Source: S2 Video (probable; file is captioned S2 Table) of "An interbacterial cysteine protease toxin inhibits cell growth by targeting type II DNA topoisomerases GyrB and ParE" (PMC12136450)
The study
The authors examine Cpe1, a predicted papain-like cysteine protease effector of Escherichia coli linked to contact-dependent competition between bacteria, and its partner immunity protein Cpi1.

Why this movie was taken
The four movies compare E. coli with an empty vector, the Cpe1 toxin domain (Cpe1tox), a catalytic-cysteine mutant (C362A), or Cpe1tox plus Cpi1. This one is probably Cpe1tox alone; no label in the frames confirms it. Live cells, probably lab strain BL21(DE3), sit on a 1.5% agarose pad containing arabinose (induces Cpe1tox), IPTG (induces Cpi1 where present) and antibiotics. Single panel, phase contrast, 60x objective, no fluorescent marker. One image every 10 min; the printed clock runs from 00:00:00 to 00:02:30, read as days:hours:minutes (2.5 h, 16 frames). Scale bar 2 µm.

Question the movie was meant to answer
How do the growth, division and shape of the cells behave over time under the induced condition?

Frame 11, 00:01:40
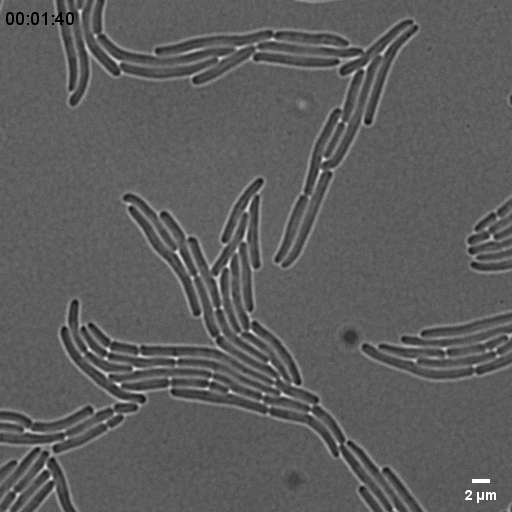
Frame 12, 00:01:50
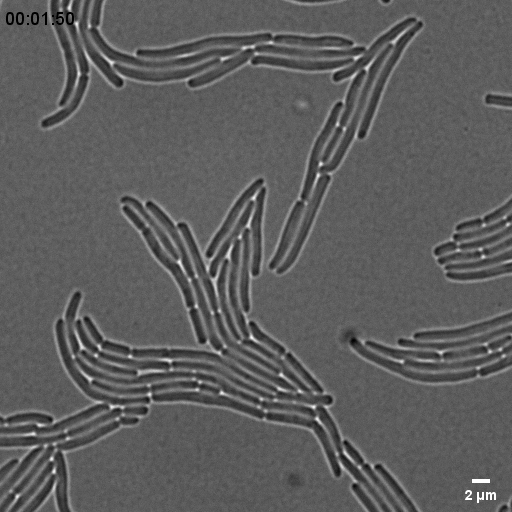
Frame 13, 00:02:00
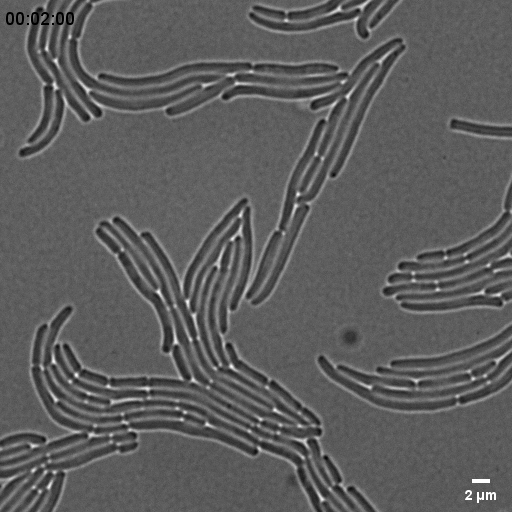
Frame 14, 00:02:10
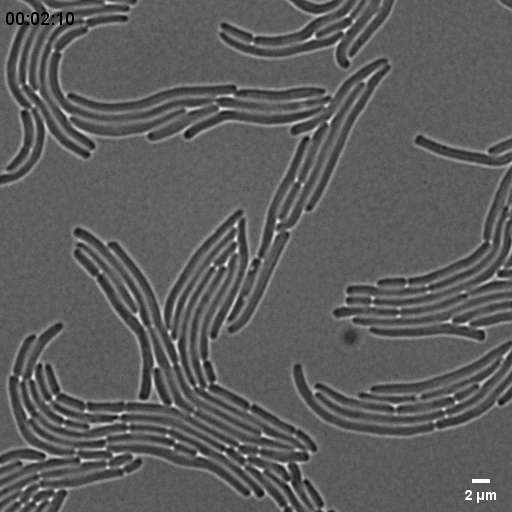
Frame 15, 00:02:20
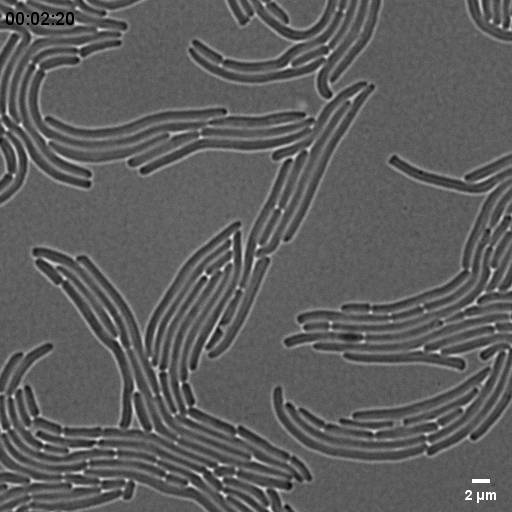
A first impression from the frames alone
Stalled short cells and filament tips look uniformly denser than filament bodies, as if DNA-free caps were being cut off. Seen: in the close-ups several short cells, and the ends of some filaments, look evenly dark, while many filament bodies have a lighter midline. The short cells barely lengthen as their siblings grow. Established: the nucleoid is less dense than surrounding cytoplasm, so a cell without one can look denser and more uniform. Inference: DNA may retract from, or fail to reach, the poles, and septa may form at its edge, releasing anucleate caps. This adds a second, independent sign to the stalling recorded in the notes. Halo effects at poles and in narrow cells could mimic it.

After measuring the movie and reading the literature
Some stalled short poisoned cells may lack DNA
In bacteria making a toxin that blocks chromosome separation, late short cells are darker than the long filaments beside them and have a flatter interior than normal cells, but only 5 of 22 in the last frame are both dark and flat, and whether those lack DNA is untested.

The tests that would settle this come first. The movie has no DNA marker. A per-cell link between density and growth came out null (15 links, rho 0.02). Septum position against the cap edge was not tested. A same-movie control, run for this revision, went partly against my first reading: short toxin cells in frame 16 are no darker than short cells in frames 3-7 (27.9 vs 27.3, p=0.85) or in empty vector, and their pole-to-interior dip matches C362A.

What survives is narrower. Late short cells have flatter interiors: range 6.8 against 14.1 early in the same movie and 11.5-13.2 in the three controls. Cells both dark and flat are 5 of 22 in frame 16 and 1/7, 4/12 and 2/15 in frames 12, 14 and 15, against 2/30 early and 3/44, 5/63 and 1/110 in controls. They are a minority, by cut-offs chosen afterwards. Short cells do look darker than filaments (38 vs 24 with a free side, 30 vs 18.5 packed), but much of that contrast is probably filaments growing paler. Many pale lines in packed groups are gaps between neighbours.

Filaments over 7 um have a pale centre and darker arms, the reverse of controls, whose two pale zones flank a dark midcell. Nucleoids are pale in phase contrast, and the paper's DAPI images show one central mass with DNA-free arms, so this profile probably reports the nucleoid. S7 also shows about four or five interior toxin cells without DAPI signal, by eye, with none noticed in the other panels. The same panel shows many short toxin cells that do hold a compact DNA spot.

Four of four short cells followed by hand, chosen by eye, barely lengthened over 20-40 min; one was released by an off-centre division. Automated growth values are too few and noisy to add much.

The best reading, at about 55%, is that a minority of the late short cells are DNA-poor products of off-centre division. Stalled cells with condensed DNA, paling filaments and focus differences remain live. S8 Fig, on Z-rings, was not available to view; the four reviewer files added only FtsZ cleavage tests.

The kind is known: a ParE-modifying Fic toxin gives central nucleoids in E. coli and DNA-free cells in Pseudomonas. What is left is the live stalling beside growing filaments under Cpe1. DAPI or HU-GFP on the same pad would decide.

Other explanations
(a) Filaments grow paler while short cells keep ordinary density, about 60% as main cause of the dark-against-pale contrast: frame-16 short cells equal early cells (27.9 vs 27.3) and filament darkness falls with length (-9.9 +/- 1.1 per ln length). Against it as the whole story: frames 12 and 14 are darker and interiors are flatter. This can coexist with the main reading.
(b) Stalled cells with a small condensed nucleoid that leaves little phase trace, about 35%: S7 shows such cells. Against: the condensed nucleoid seems to leave a pale zone in filaments.
(c) Halo, focus and movie differences, about 30% as a contributor: +Cpi1 and C362A are paler overall than empty vector, and pole dip does not separate toxin frame 16 from either. Against as sole cause: the flatness change holds within the same movie.
(d) Segmentation error, about 10%: straightened cells were inspected, but frame counts are small.

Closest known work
Nearest, PMC7479194 (opened): ParE-AMPylating Fic toxins give filaments with central unsegregated nucleoids in E. coli, and Fic-2 gives more Hoechst-negative cells in P. fluorescens. Same target logic and outcome; differs in modification and in using fixed, stained cells. Left as new: live view of short cells stalling beside growing filaments under Cpe1, and the phase profile; not DNA loss itself, which is unproved here. PMC12136450 (opened): source paper, central DNA reported, DNA-free small cells only visible in S7. PMC11205073 (opened): nucleoid has low refractive index, visible by phase contrast. PMC3956765 (not opened, search entry only): FtsZ in nucleoid-free E. coli. Established knowledge, not retrieved: gyrB and par mutants produce anucleate cells.

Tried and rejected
My first version claimed that short toxin cells are darker than controls in general; the same-movie control removed that for frame 16. It also left out that pole dip does not separate toxin short cells from C362A (5.1 and 5.0 vs 5.3; 5.0 vs 6.1, p=0.84). Also: threshold segmentation merged cells; an over-strict end filter left too few; automated linking gave 15 toxin links and rho 0.02, p=0.94; pole darkness alone is not diagnostic; packed short cells do not differ from empty vector in darkness (p=0.098).

